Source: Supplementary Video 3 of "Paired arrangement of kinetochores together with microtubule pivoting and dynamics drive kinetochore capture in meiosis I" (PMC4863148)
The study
The authors film live zygotes of the fission yeast Schizosaccharomyces pombe at the onset of meiosis I, track microtubules and kinetochores, and compare the measurements with a stochastic model of how microtubules, which grow from the spindle pole bodies, find kinetochores.

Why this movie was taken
It is part of the description of microtubule behaviour in unperturbed zygotes; no drug or mutant treatment is mentioned. The legend says tubulin is labelled with GFP (green) and the kinetochore protein Ndc80 with tdTomato (magenta), but the frames are greyscale, apparently one channel, most likely tubulin-GFP (not stated). Single panel. Spinning-disc microscopy; the paper's measurements use maximum-intensity projections of z-stacks. About 4.3 s between frames; the printed clock runs from -90.93 s to 264.13 s. What time zero marks in this movie is not stated. Scale bar 1 µm. No structure is labelled in the frames.

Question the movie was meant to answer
How does the orientation of individual microtubules behave over time at the onset of meiosis I?

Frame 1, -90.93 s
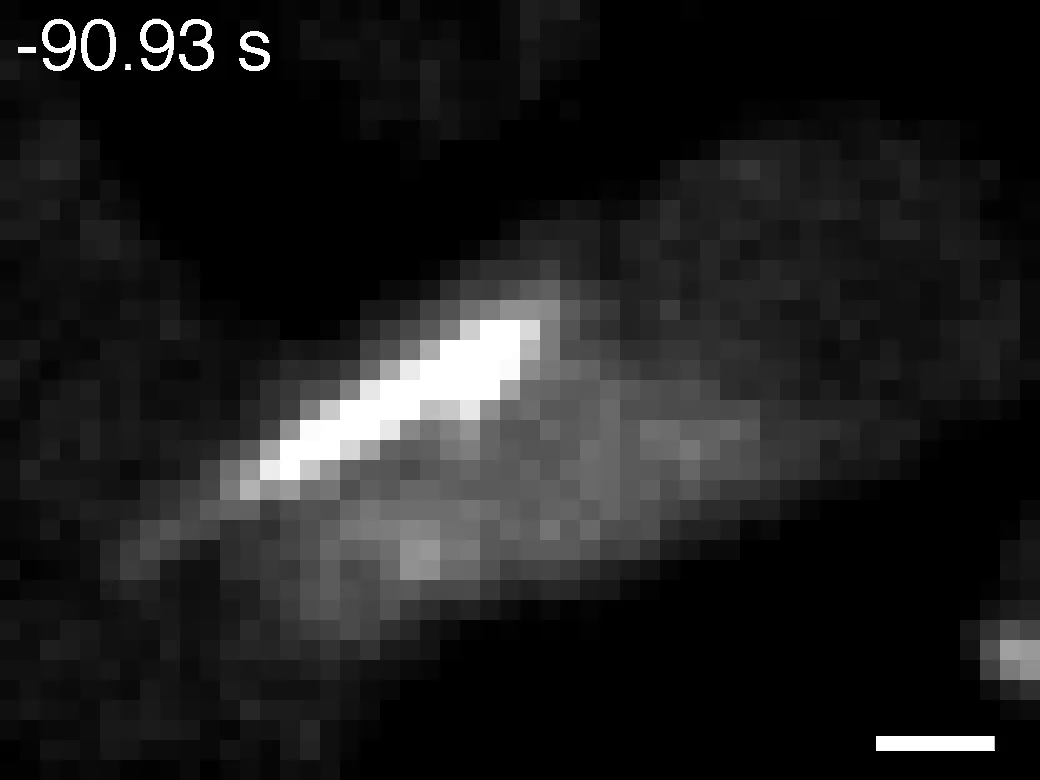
The system is the meiotic nucleus of a fission yeast zygote. Its spindle pole bodies, embedded in the nuclear envelope, nucleate microtubules with their minus ends held at the pole and plus ends that grow and shrink. In fission yeast the envelope stays largely intact, so the search happens inside the nucleus. During the preceding horsetail stage telomeres, not centromeres, cluster at the pole body (PMC5017736), so as meiosis I begins kinetochores lie away from it and must be found again. The movie asks whether a microtubule keeps its direction or changes angle about the pole, which would set how much nuclear space it searches.

At this moment most of the visible polymer is in one straight bundle, with a saturated core about 2.6 µm long. Its thick end probably lies near a pole body, since overlapping microtubules of unequal length would produce the taper and the faint extension at the other end. The bundle skirts the nucleus roughly along the cell axis. Before meiosis I, microtubules are known to run parallel to that axis (PMC5017736), so a residual horsetail array fits at least as well as an early spindle; one frame cannot decide. The haze beside it, stronger than in the rest of the cell, is probably unpolymerised tubulin and unresolved polymer in the nucleus. No separate microtubule is clearly resolved, and kinetochores are not identifiable.

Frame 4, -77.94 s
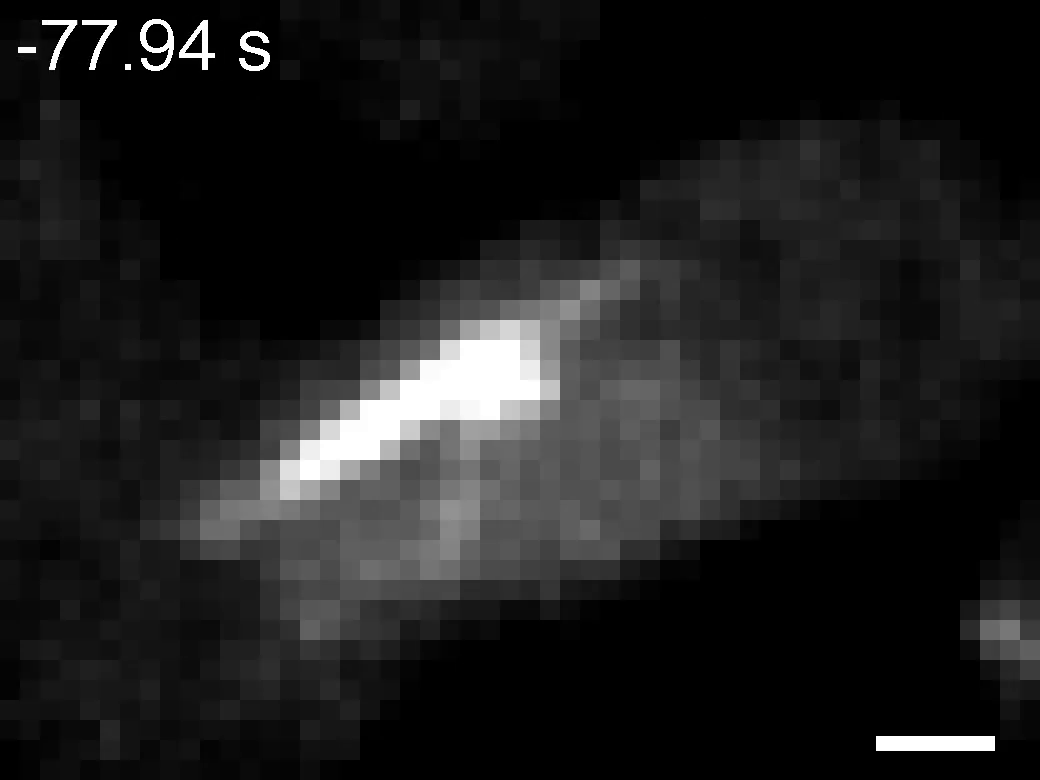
Faint microtubules at the ends of the bundle are turning over within seconds, and one probably now points into the nucleus. From -86.60 s a dim strand about 1.3 µm long runs from the bundle, roughly 1 µm inside its thick end, into the tubulin haze, steeply angled to the bundle. Its persistence over three frames makes a microtubule or thin bundle more likely than noise, but where it meets the bundle does not place a pole body at the thick end's tip. Its small angular changes are too close to the pixel size to call pivoting.

Polymer also appears beyond the thick end, nearly in line with the bundle, reaching roughly 1 µm by -82.27 s and then holding. The extension at the tapered end shortens by about half a micrometre or more, mostly between -86.60 and -82.27 s, as plus-end depolymerisation would produce, though sliding or tilting is possible. The new extension skirts the edge of the haze, so it may be cytoplasmic rather than intranuclear. The bundle's identity remains open.

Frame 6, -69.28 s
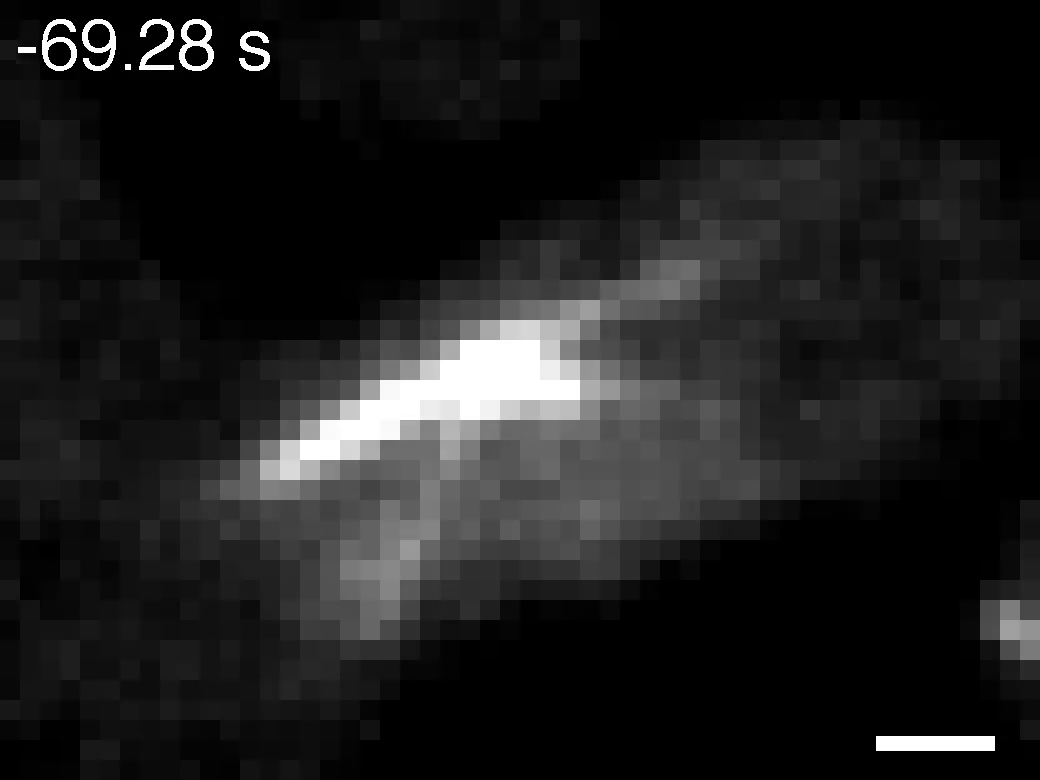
The strand inside the nucleus is now elongating, consistent with net plus-end growth. It reaches about 1.8 µm from the bundle, up from roughly 1.3 µm, in under nine seconds, and its tip is at the edge of the tubulin haze, probably near the envelope. Its far half looks broader, so a second microtubule or splaying is possible. The strand turns by about 5-8°, but the bundle tilts similarly in the same direction. The angle between them barely changes, so this may be rotation of the whole array rather than independent pivoting.

Beyond the thick end, the other extension also lengthens by about half a micrometre, with a fainter continuation well past the haze, which strengthens the case for cytoplasmic microtubules. The thick end itself now forks, with a short projection toward the nucleus, perhaps another microtubule. The tapered extension dims, so some polymer may be lost there.

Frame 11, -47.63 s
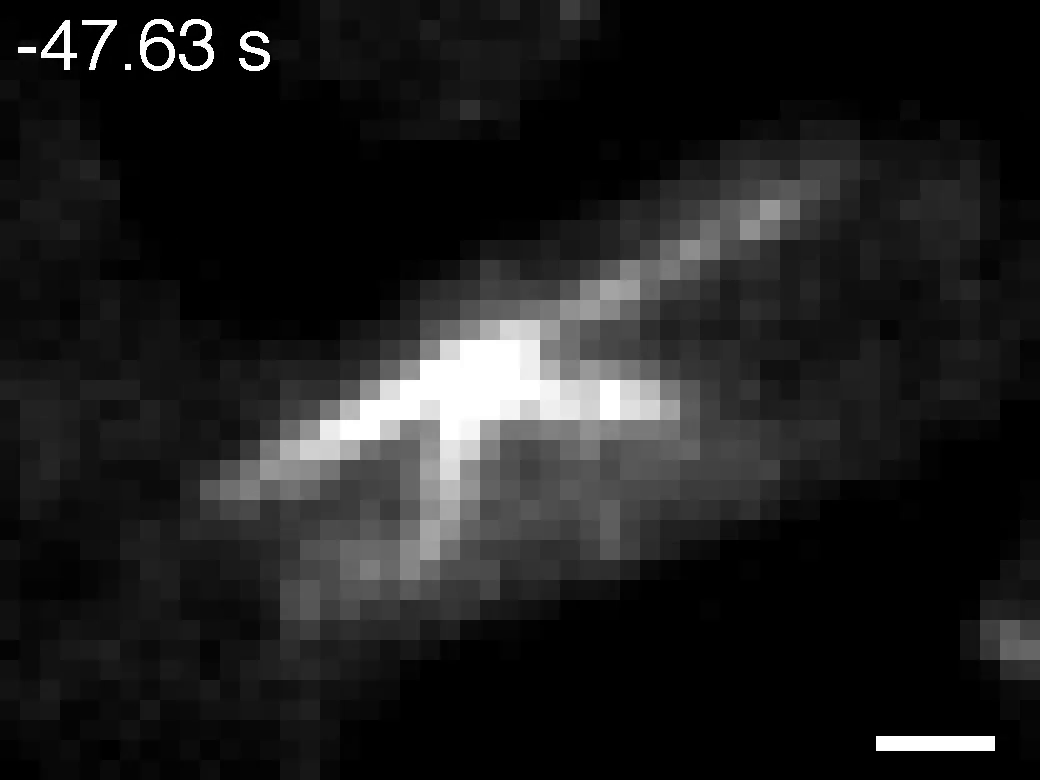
The array now looks like microtubules radiating from one hub, and one arm appears to pivot. The short projection from the thick end grows into the nuclear haze, reaching about 1 µm. It lies nearly level at -60.62 s, dips by roughly 15-20° toward the nuclear interior by -56.29 s, then swings partly back by -47.63 s. The bundle barely turns, so rotation of the whole array cannot explain this. Thermally driven pivoting about the pole, reported for microtubules held at the fission yeast pole body (PMC4127178), would, and would let one microtubule sweep more volume, though replacement by another microtubule remains possible.

The intranuclear strand brightens outward from its base, probably through added or newly growing microtubules, and is steeper by about 10°; its old distal haze is no longer clearly continuous. The outer extension lengthens, fastest at first, to nearly 3 µm, well beyond the haze, as expected of a cytoplasmic microtubule. The bundle's far half dims, suggesting polymer loss.

This convergence restores the case for a pole body within the thick region and weakens the early-spindle reading.

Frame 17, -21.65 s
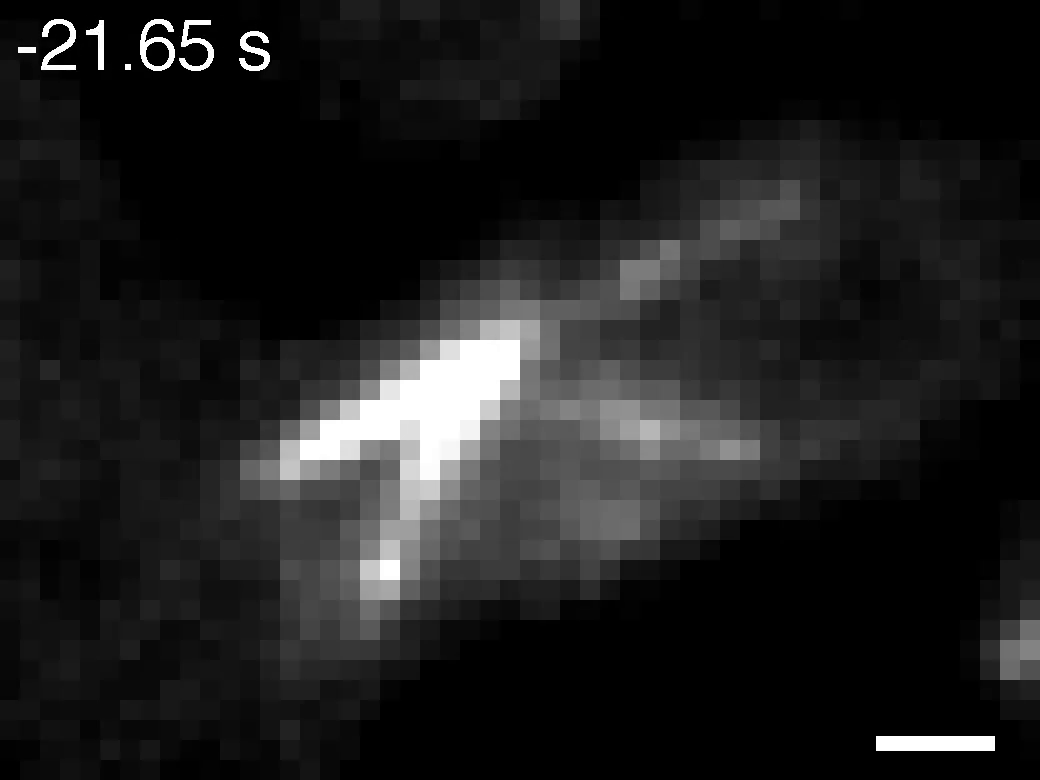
Microtubules on opposite sides of the hub now change in different ways: one arm is lost and replaced, while another swings. The short intranuclear arm stays bright until -38.97 s, then collapses to a dim haze within one frame, as catastrophe and depolymerisation of several microtubules would produce. By -21.65 s a thinner, longer filament reaches about 2 µm from the hub there, inclined toward the nuclear interior, probably new growth or a survivor.

The intranuclear strand keeps its steep angle until about -34.64 s, fading distally, then swings roughly 10° toward the bundle's tapered end and brightens. The bundle keeps its angle, so the array has not simply rotated. This supports pivoting, though growth of new microtubules at another angle could contribute. The bright tip may be overlapping ends; kinetochore contact cannot be judged from tubulin alone.

The bundle brightens but shortens by about 0.4 µm late on, and the outer extension dims and retracts modestly. The strand's line now converges on the thick end, favouring a pole body in or near it.

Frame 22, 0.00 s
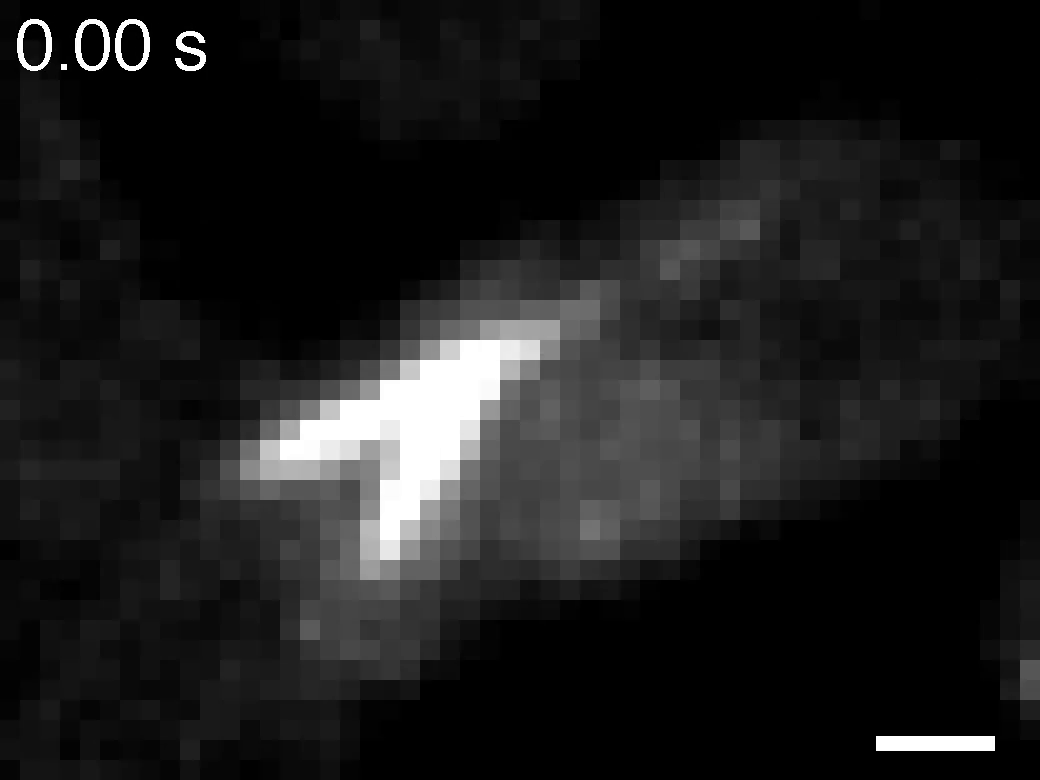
Two microtubule populations at the same hub now have opposite fates: one depolymerises while the other gains polymer. The thin arm inclined into the nuclear interior shortens from about 2 µm at -21.65 s, is only a diffuse patch by -12.99 s, and is gone by -8.66 s. Losing that much in roughly ten seconds fits catastrophe and fast plus-end shrinkage, though its final stretch is not resolved.

The other intranuclear strand barely pivots. Its saturated core advances outward from the hub until the strand is a solid bundle about 2 µm long, while its faint outermost tip retreats slightly. New microtubules growing along existing ones would probably explain this. Bundling may also stiffen the strand and damp thermal pivoting, but the frames cannot test that.

The outer extension becomes dimmer and patchy without clear net shortening. Two strong arms now form a V from one thick end, strengthening the case for a pole body there. Nothing in the array obviously marks time zero.

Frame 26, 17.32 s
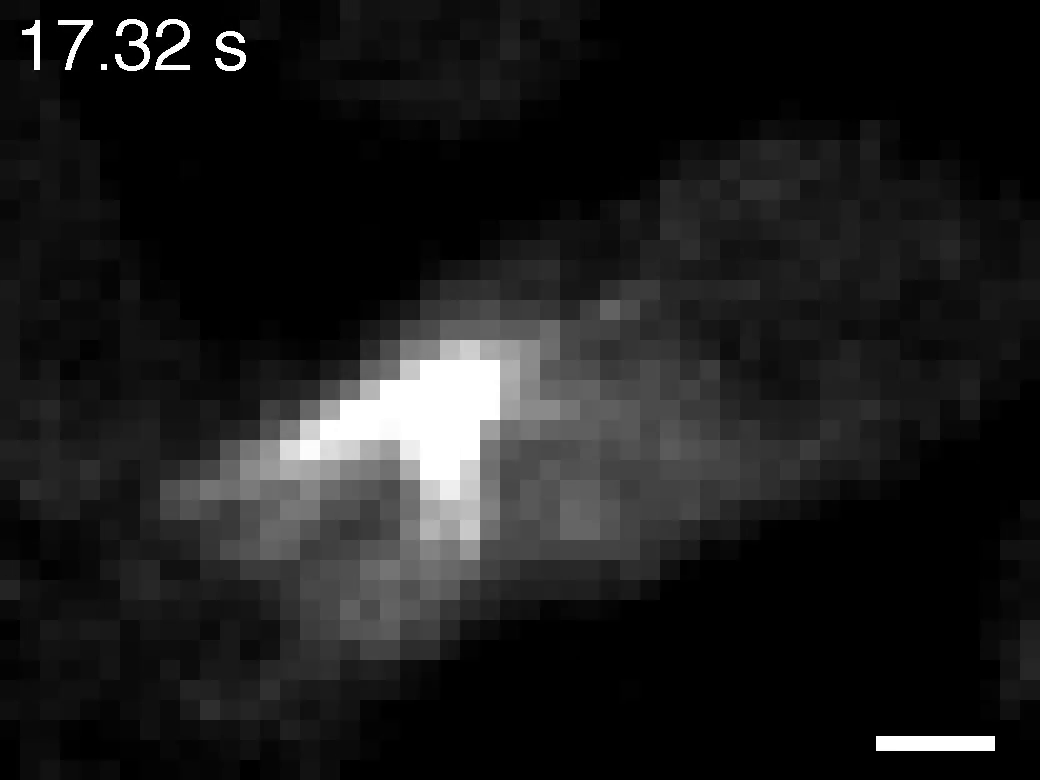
The bundled intranuclear strand now pivots about the hub while it loses polymer. While still bright, it starts turning by 8.66 s; by 17.32 s it has swung roughly 25° away from the tapered arm, becoming nearly vertical, while the other bundle barely turns. That weakens my suggestion that bundling damps pivoting. Thermal pivoting measured for a single 1.5 µm microtubule (0.001 rad² per second, PMC4127178) would typically give about 9° in this time, so the swing is large for a bundle. Its solid core drops from about 1.7 to 1.2 µm between 4.33 and 12.99 s, as depolymerisation of several microtubules would produce. A dim remnant persists beyond it, so uneven loss of differently angled microtubules could exaggerate the swing.

The outer extension also fades to a small residue, and the thick end loses about half a micrometre between 4.33 and 8.66 s. Its former tip was therefore probably overlapping microtubules, with the pole body farther inside than it seemed, although pole movement is possible. Meanwhile, faint polymer spreads beyond the tapered arm, forking by 17.32 s, probably as new or splayed microtubules.

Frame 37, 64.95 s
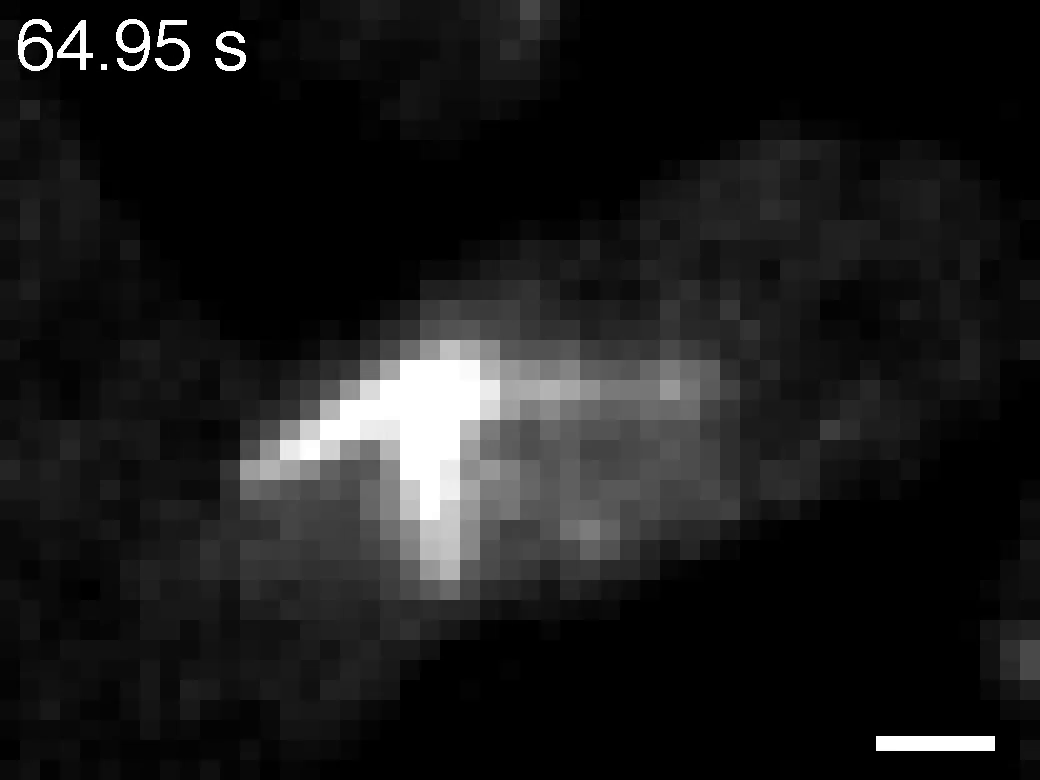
The hub now sends a new microtubule into the side of the nucleus that it left unsearched after the collapse before time zero. By 47.63 s a projection reaches about 0.8 µm beyond the thick end, then about 1.4 µm at 56.29 s and 1.8 µm at 64.95 s. That steady advance, near 3-4 µm per minute, fits plus-end growth from the pole body. The arm stays roughly level with little clear pivoting, and its tip reaches the far edge of the tubulin haze. It follows the haze margin, so it is probably intranuclear and beside the envelope, though projection cannot exclude an outside path.

The near-vertical strand changes both length and angle. It leans slightly toward the side of the new arm until 43.30 s, then comes back by roughly 10-15° toward the tapered arm by about 60.62 s. Its faint tip is lost by 47.63 s and then returns, extending about half a micrometre by 64.95 s, as rescue or new growth would produce. Because the angle changes while the strand is shortest, regrowth along a new line explains it as well as pivoting does. The faint branches beyond the tapered arm bend off its axis until 38.97 s, then largely disappear by 56.29 s, probably through depolymerisation.

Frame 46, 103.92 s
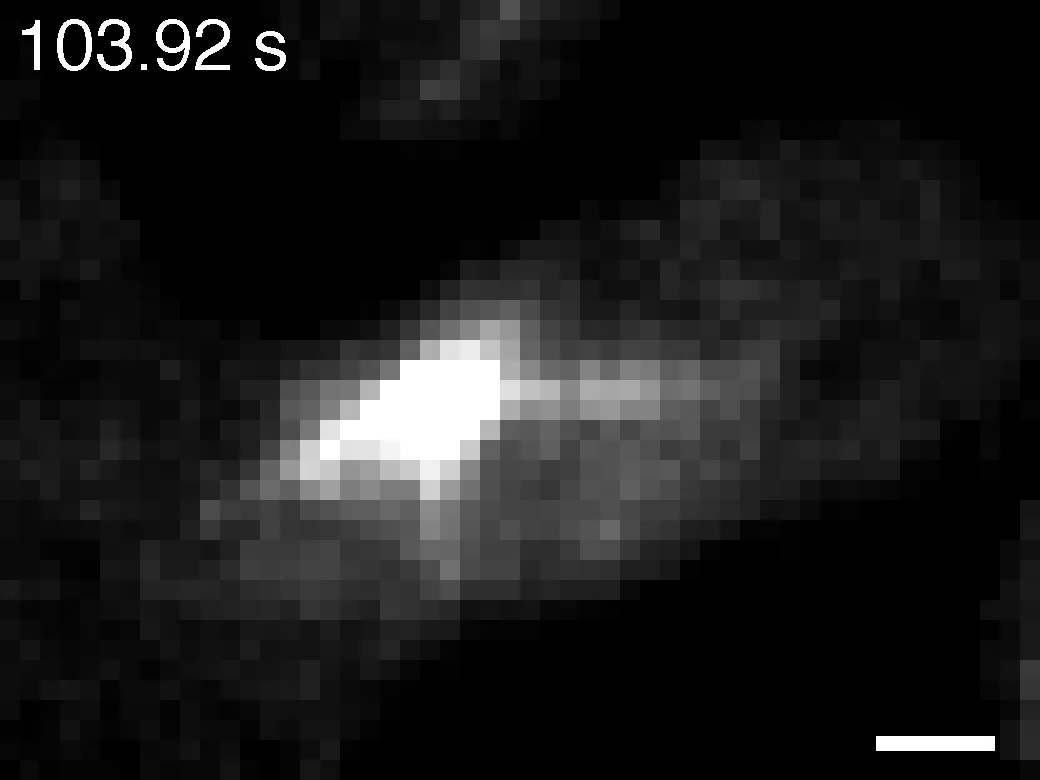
The near-vertical intranuclear bundle now loses most of its microtubules, leaving a thin survivor close to the same angle. Its saturated core retreats toward the hub between 73.61 and 90.93 s, while a dim filament still reaches about as far as before, then shortens modestly by 99.59 s. Staggered catastrophes within a bundle would explain the loss. The survivor also leans gradually toward the tapered arm, by roughly 10-15° at 95.26 s, and is back near vertical at 99.59 s. Pivoting would produce this, though its base shifts slightly too and other microtubules may be exposed as the bundle thins. The wedge between this strand and the tapered arm fills in, so short new microtubules, or some merging with that arm, may contribute.

The level arm extends to roughly 2.1 µm and brightens by 77.94 s. It then dims distally, and from 86.60 s a short bright segment near the hub tilts slightly into the nucleus; polymer is level again by 103.92 s. Replacement or slight pivoting could produce this. A short projection on the hub's outer side peaks near 99.59 s, perhaps cytoplasmic regrowth. The tapered arm's bright core also shortens, so polymer is concentrating near the pole.

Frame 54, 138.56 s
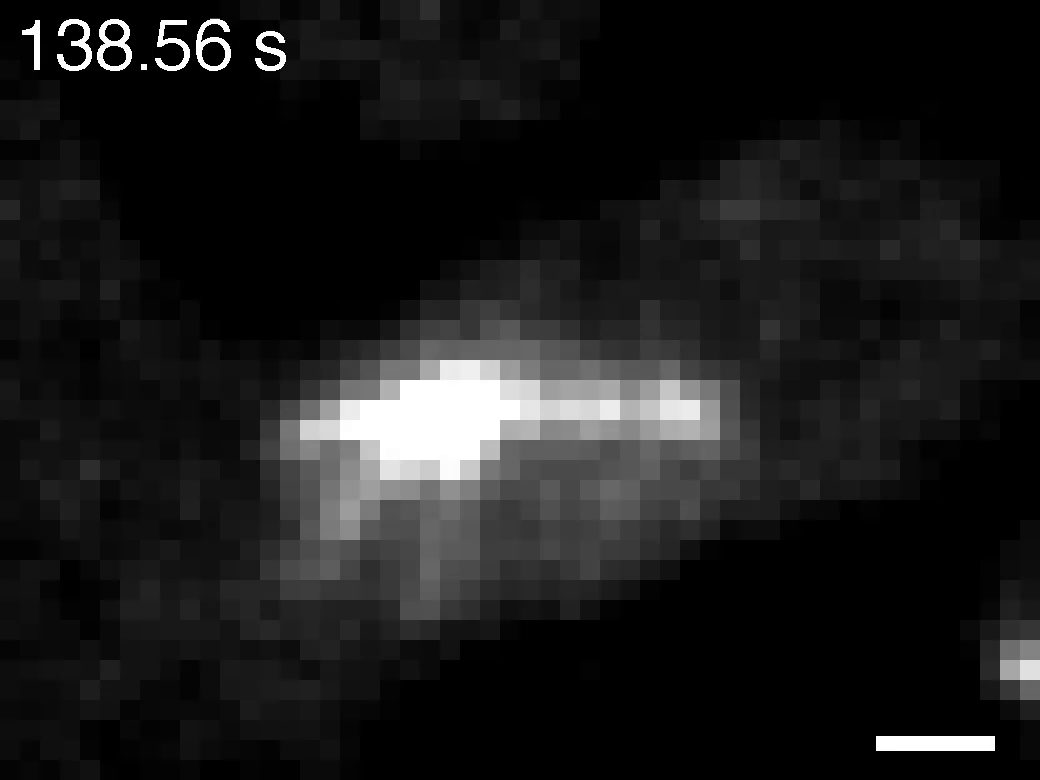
The longest-lived bundle, the tapered arm, now changes orientation itself. It tips slightly toward the nuclear interior until about 116.91 s, then swings by roughly 15-20° away from it by 134.23 s, most of it before 125.57 s. The level arm meanwhile dips into the nucleus by only about 5-8° at 121.24 s, without a clear full return. The near-vertical strand regains polymer until 125.57 s, then dims and leans about 15-20° toward the tapered arm. All three arms therefore turn in the same rotational sense, so turning of the pole body or nucleus may contribute. Their unequal sizes and timing still suggest that each also pivots about the pole or exchanges microtubules on its own.

As the tapered arm swings, a faint filament beneath it becomes distinct, about 1 µm long by 138.56 s. It could be new growth from the hub, or a microtubule splayed from the bundle, in which case some of the apparent swing is the bundle coming apart.

The level arm shortens, then regrows to nearly 2 µm with a bright tip, suggesting renewed plus-end growth and bundling. The small outer projection and the faint extension beyond the tapered arm are lost by 116.91 s.

